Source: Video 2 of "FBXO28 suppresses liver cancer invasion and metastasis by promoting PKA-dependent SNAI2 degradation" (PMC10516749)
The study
The authors change the level of FBXO28, a substrate receptor of SCF ubiquitin ligase complexes, in human hepatocellular carcinoma cell lines and test migration, invasion and metastasis, using wound-healing and transwell assays among others.

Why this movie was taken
It is the FBXO28-overexpression half of a wound-healing pair; Video 1 shows Huh7 cells with the vector control. Huh7 cells were transfected with FBXO28-Myc-Flag for 48 h, seeded in a 96-well plate (20,000 cells per well), scratched automatically when confluent, and kept in serum-free medium on a BioTek Lionheart FX imager. Single greyscale panel; no fluorescent marker is described, and the Flag tag is not visible in the images. The cell-free vertical band is the scratch. The printed clock runs from 0 to 68 h; with about 35 distinct images, this suggests about one every 2 h. A scale bar is drawn at lower right, but its label is not legible.

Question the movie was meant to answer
How do the cells and the edges of the scratch behave over time when FBXO28 is overexpressed?

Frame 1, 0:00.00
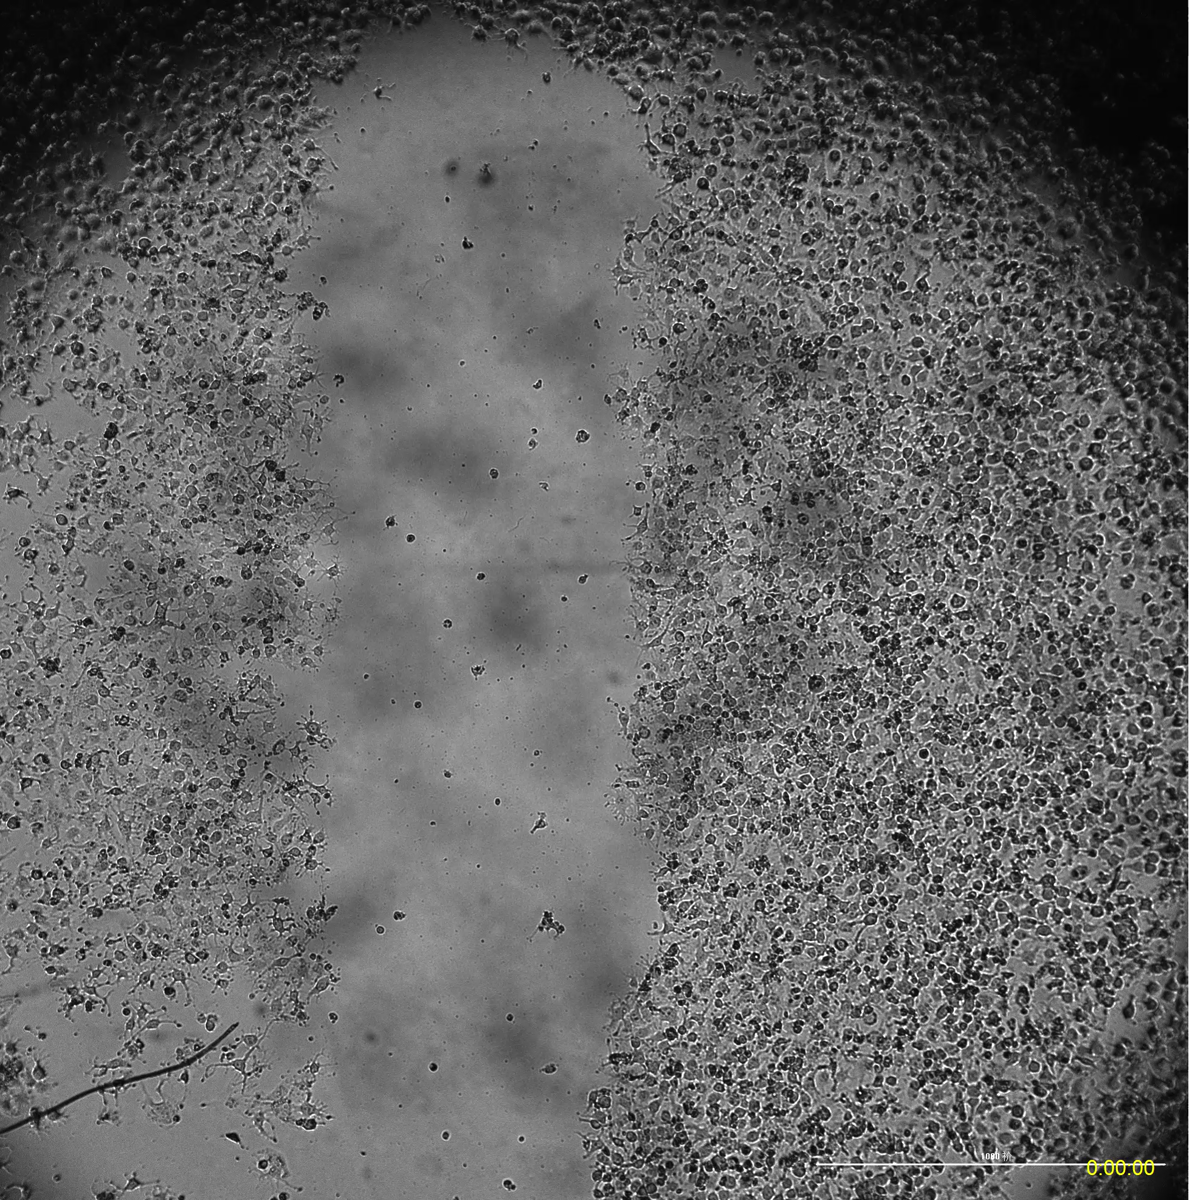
Huh7 cells are hepatocellular carcinoma cells that normally grow as an epithelial-like sheet, held together by cell-cell junctions and anchored to the plastic by integrin adhesions. In other scratched epithelia, loss of neighbours prompts edge cells to polarise, push out actin-driven lamellipodia and pull followers along. FBXO28 joins SKP1 and CUL1 and selects proteins for ubiquitination, so extra FBXO28 could shift the stability of proteins that govern adhesion or motility. The experiment asks whether these cells then advance into the gap. Serum-free medium limits the contribution of division, though it also stresses cells, and transient transfection probably leaves expression uneven.

At time zero the gap is open from end to end, holding only isolated rounded cells and fragments, probably left by the scratch. The two banks differ: one is densely packed, while the other is a looser network with bare patches, so it has fewer cells and weaker contacts to drive collective movement. Many edge cells are angular with thin spikes; these could be retraction fibres left by scraping and shrinkage or early protrusions, and one frame cannot separate them. Broad lamellipodia are not evident. Numerous dark, rounded cells among the spread ones may be loosely attached, dividing or dying.

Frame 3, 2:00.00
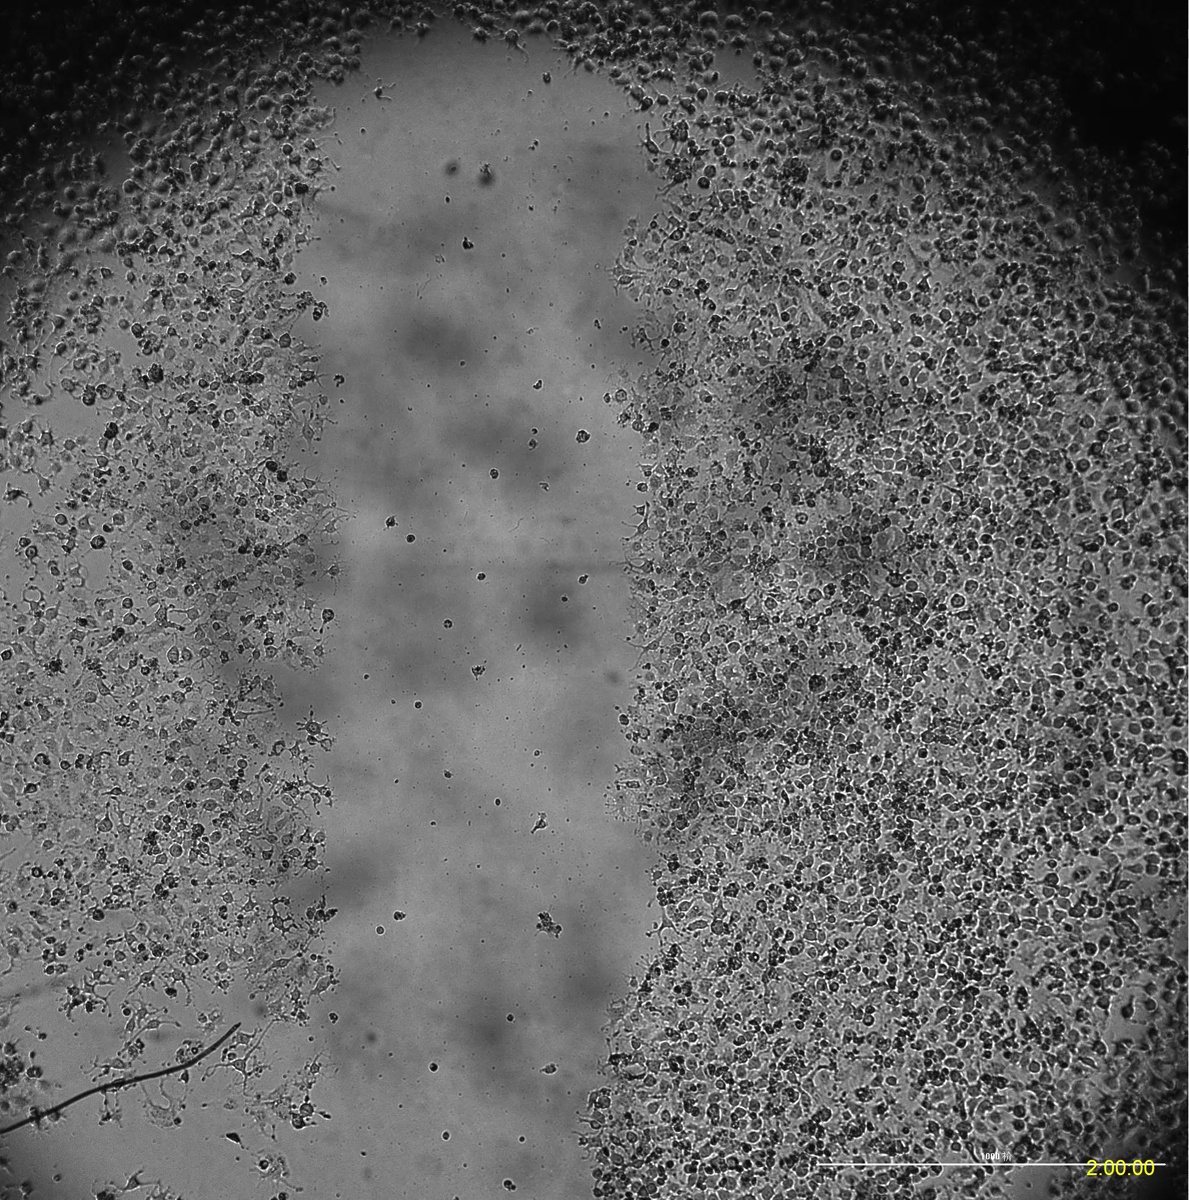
The cell sheet has not begun closing the wound: after two hours both edge outlines lie almost where they started, and no broad lamellipodia or leader cells have appeared. The isolated cells and fragments in the gap have also stayed in place, so they are stuck to the plastic, but they are not crawling.

What changes is cell shape along the margin. On the denser bank, a few edge cells that looked flat now appear rounder or drawn in to a small body with thin arms, and a large rounded cell has appeared at the margin of the sparser bank. Shrinkage around fixed adhesion points would leave such arms, which favours retraction fibres over early protrusions. Actomyosin contraction after scraping or serum loss is a probable cause; rounding could also mean mitosis, detachment or early death. In other epithelia, edge cells often protrude within hours, so this start is slow. The companion vector-control cells also advance little or not at all in their first two hours (about 1% of the gap at most), so this pause is probably shared and not a mark of FBXO28.

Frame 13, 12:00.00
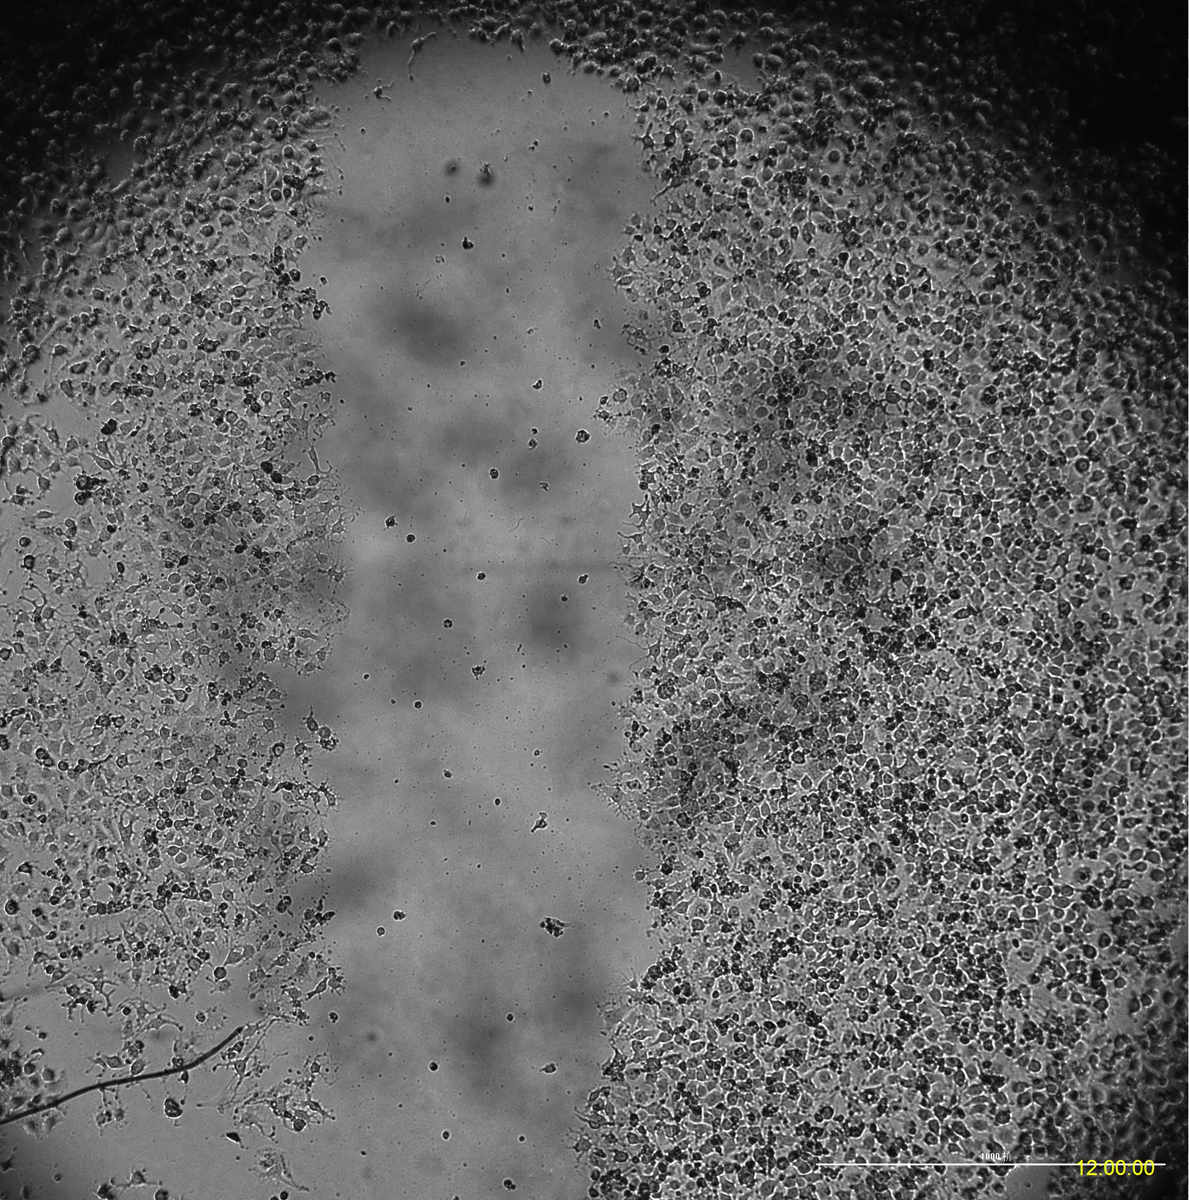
Both margins are remodelling, but the sheet is barely migrating: over the first 12 h the gap narrows by only about 1-2%. A few cells on the sparser bank flatten into thin, low-contrast margins facing the gap, and one edge cell stretches into a spindle lying largely along the wound. Short processes also reach out locally from the denser bank, while neighbouring stretches hold their line. This looks like individual cells making new adhesions, probably with actin-driven protrusions, without enough coordinated traction to pull followers forward. The vector-control gap is already about 12% narrower at this age, so this start is slow by comparison, although that layer is also denser.

One star-shaped edge cell on the sparser bank probably divides: it rounds up at 6 h, two small bodies occupy its place at 8 h, and both put out short spikes by 12 h. Some compact edge cells are therefore mitotic and not retreating, and division continues in at least one cell despite serum-free medium. Behind this margin, bare patches shrink, so cells there spread into free space even while the wound edge waits.

Dark rounded cells persist in both banks; viability is not reported here. The scattered cells in the gap hold their positions, although one small cluster keeps rearranging its arms.

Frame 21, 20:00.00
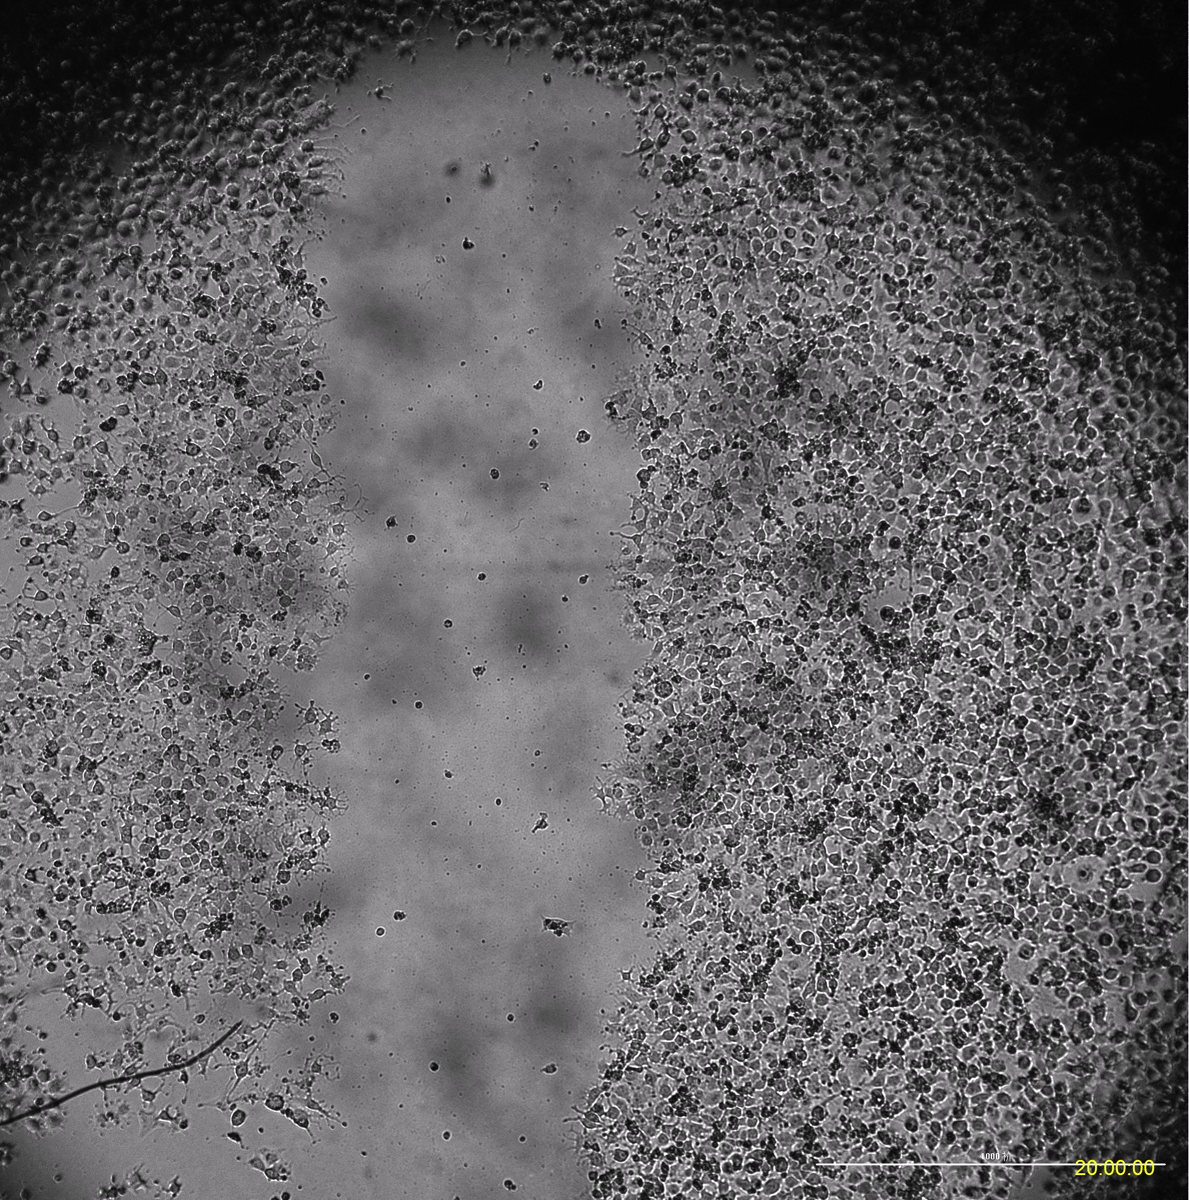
The sheet has hardly advanced at 20 hours: the gap is only about 3-4% narrower than at the start, and edge cells keep probing it without a collective advance. On the sparser bank, several cells send thin, branched processes into the open space, most clearly near the well's rim and around the earlier spindle-shaped cell, while their bodies stay close to the old margin. The two probable daughter cells there move slightly apart and grow fine arms. On the denser bank, a flat cell at the edge has drawn in and become compact, so local gains are again being lost. Adhesions that fail to mature, or too little traction to pull followers, could explain this. The vector-control gap has lost about a fifth of its width by now, so the lag is real relative to that well, but one well of unequal density cannot assign it to FBXO28.

Inside the denser bank, dark rounded cells now sit in tighter clumps. Movement of the underlying sheet may be sweeping poorly attached cells together, or neighbours may be rounding up and adhering to one another. Stress from serum withdrawal or transfection is plausible, but death cannot be confirmed without a viability marker. The vector layer has fewer such clumps at this time.

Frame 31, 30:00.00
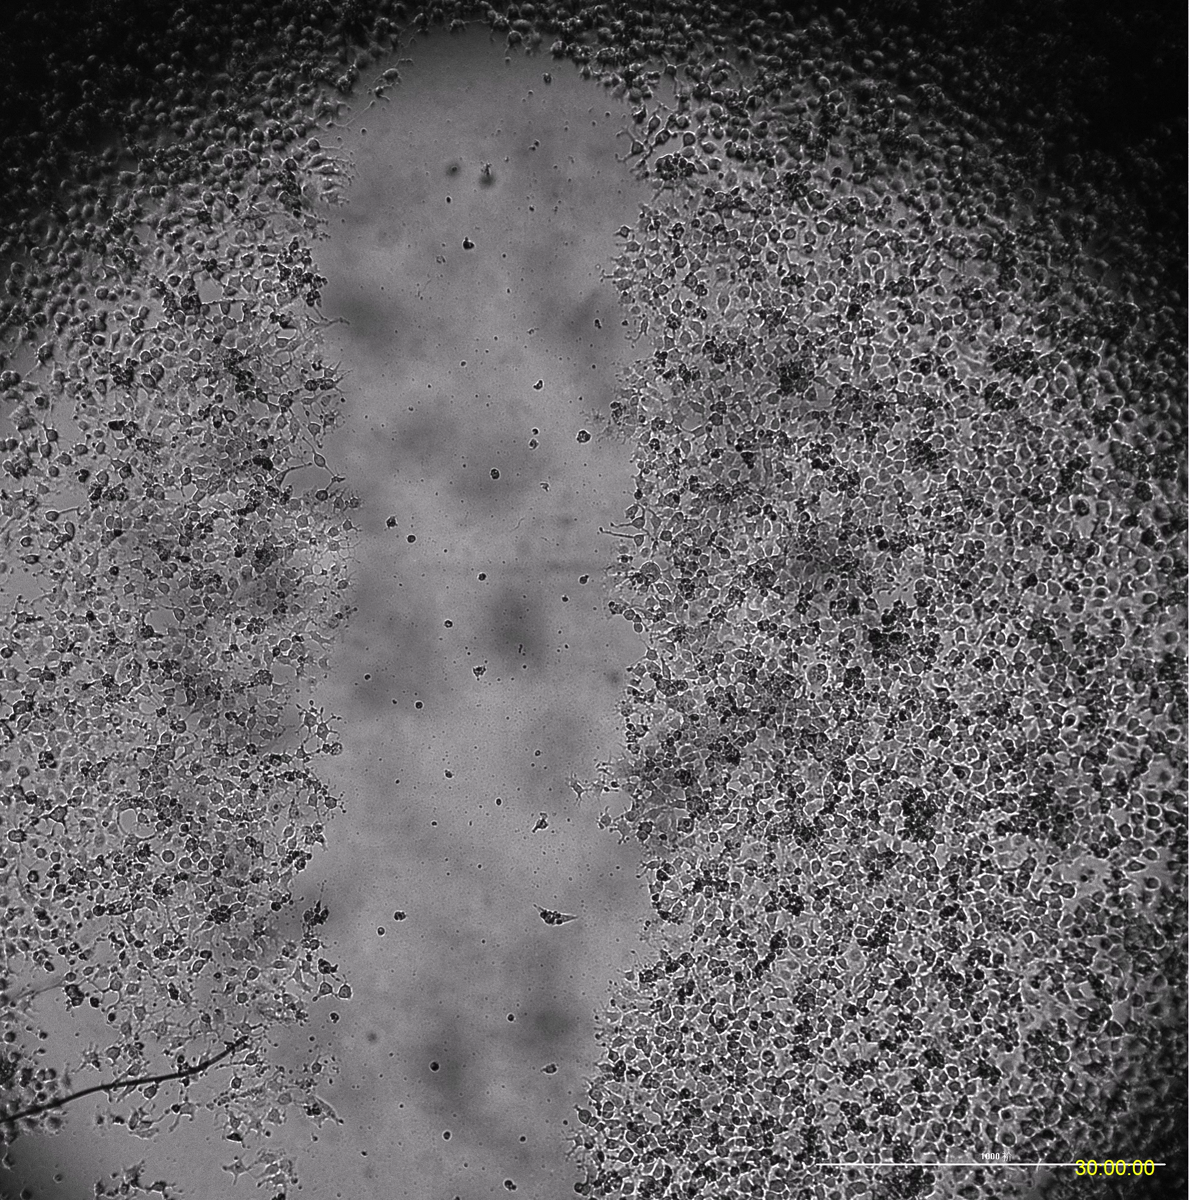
The sheet now starts a slow but measurable advance, and the gap is about 8% narrower than at the start. Each bank has gained roughly half a cell width or less since 20 h, so thin processes still reach much further than the cell bodies behind them. On the sparser bank, flat cells in the middle stretch move up slightly, yet the longest branched arms there at 20 h have been withdrawn, so protrusion remains reversible. On the denser bank, two neighbouring edge cells hold out long, club-tipped arms and another star-shaped cell stands further out, while near the well's rim the margin loosens into star-shaped cells with open spaces between them. Edge cells there probably lose contacts with neighbours.

Inside the denser bank, dark rounded cells gather into more distinct clumps, and small bare patches lie beside some of them. Local contraction or movement of the layer beneath could sweep weakly attached cells together; serum-free stress may contribute, but death remains unproven.

Within the gap, the stranded cluster that had flattened at both ends by 20 h draws in, then stretches into a tapered shape by 30 h with little net travel. Some of its cells are probably alive and can make and release adhesions. The other fragments stay put.

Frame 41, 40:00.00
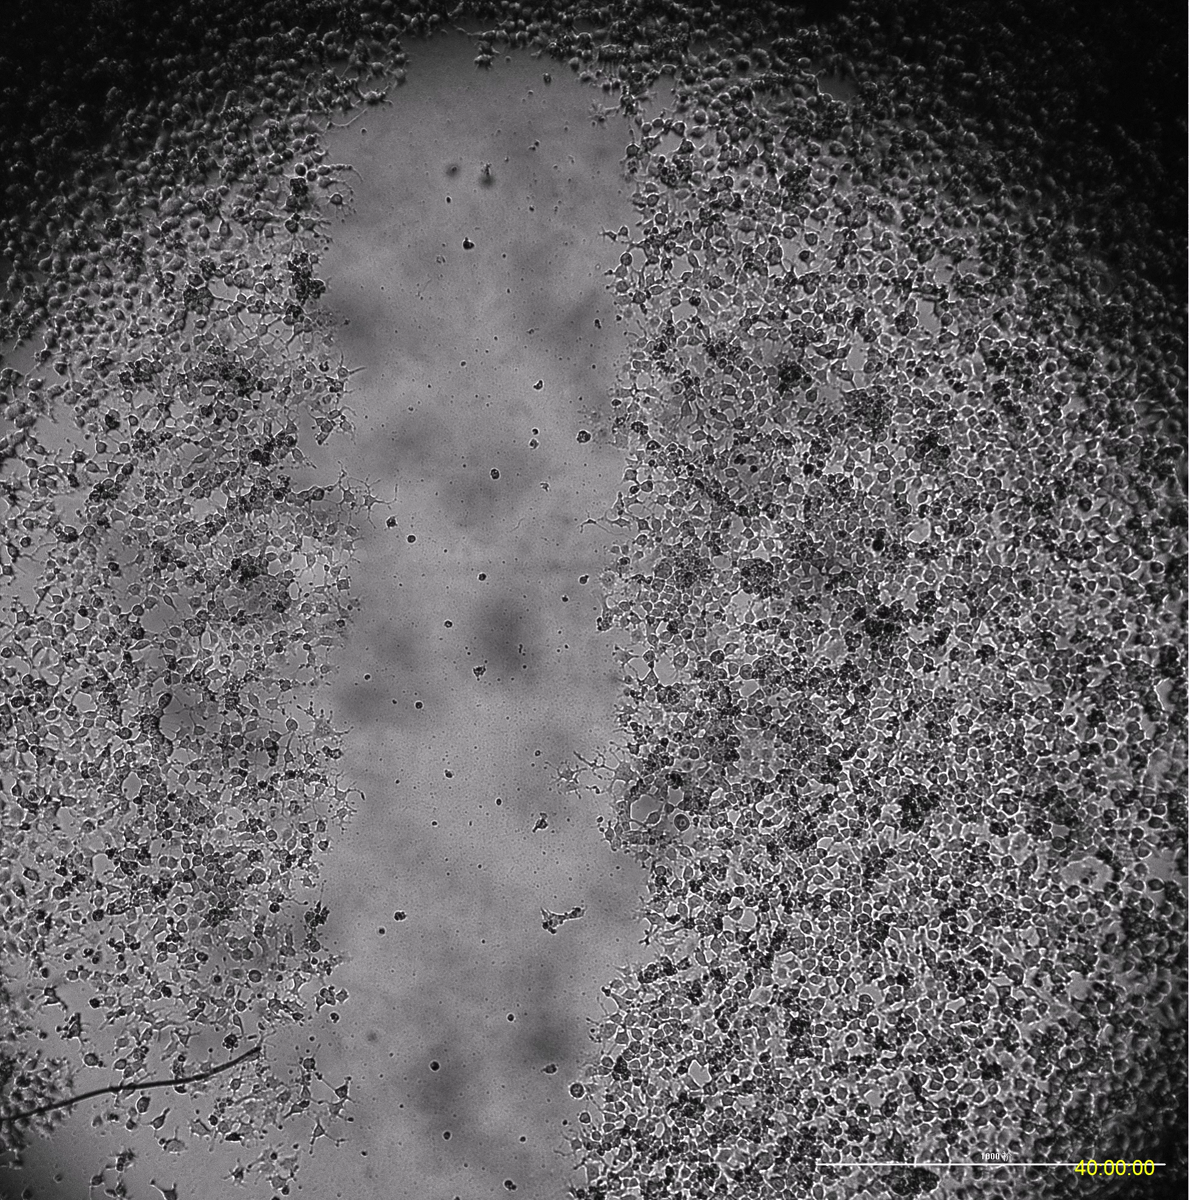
The sheet keeps advancing slowly, with the gap now about 13% narrower than at the start, while individual edge cells explore well ahead of it. On the sparser bank, a branched cell near the middle reached about two cell widths beyond its neighbours by 34 h and stays there, joined to them by fine threads. On the denser bank, one long arm seen at 30 hours stays stretched into the gap, but its thickened, branching tip is now tied to the bank only by a thin thread and its cell body has not followed. These processes persist for hours, so they are probably supported by new adhesions and are not merely retraction fibres. Most of the margin lags far behind them, suggesting weak coupling or too little traction; the vector-control gap is about 40% narrower at this age.

Behind the edges, the layer keeps loosening: small open patches are more evident among the denser bank's cells, while dark rounded cells remain clumped. Contraction, cell loss or both could open these spaces, and serum-free stress may contribute.

The stranded cluster in the gap becomes compact at 34 h and then lengthens into two lobes by 40 h without travelling, strengthening the case that some of it is alive, but adhesion and spreading are not producing net migration.

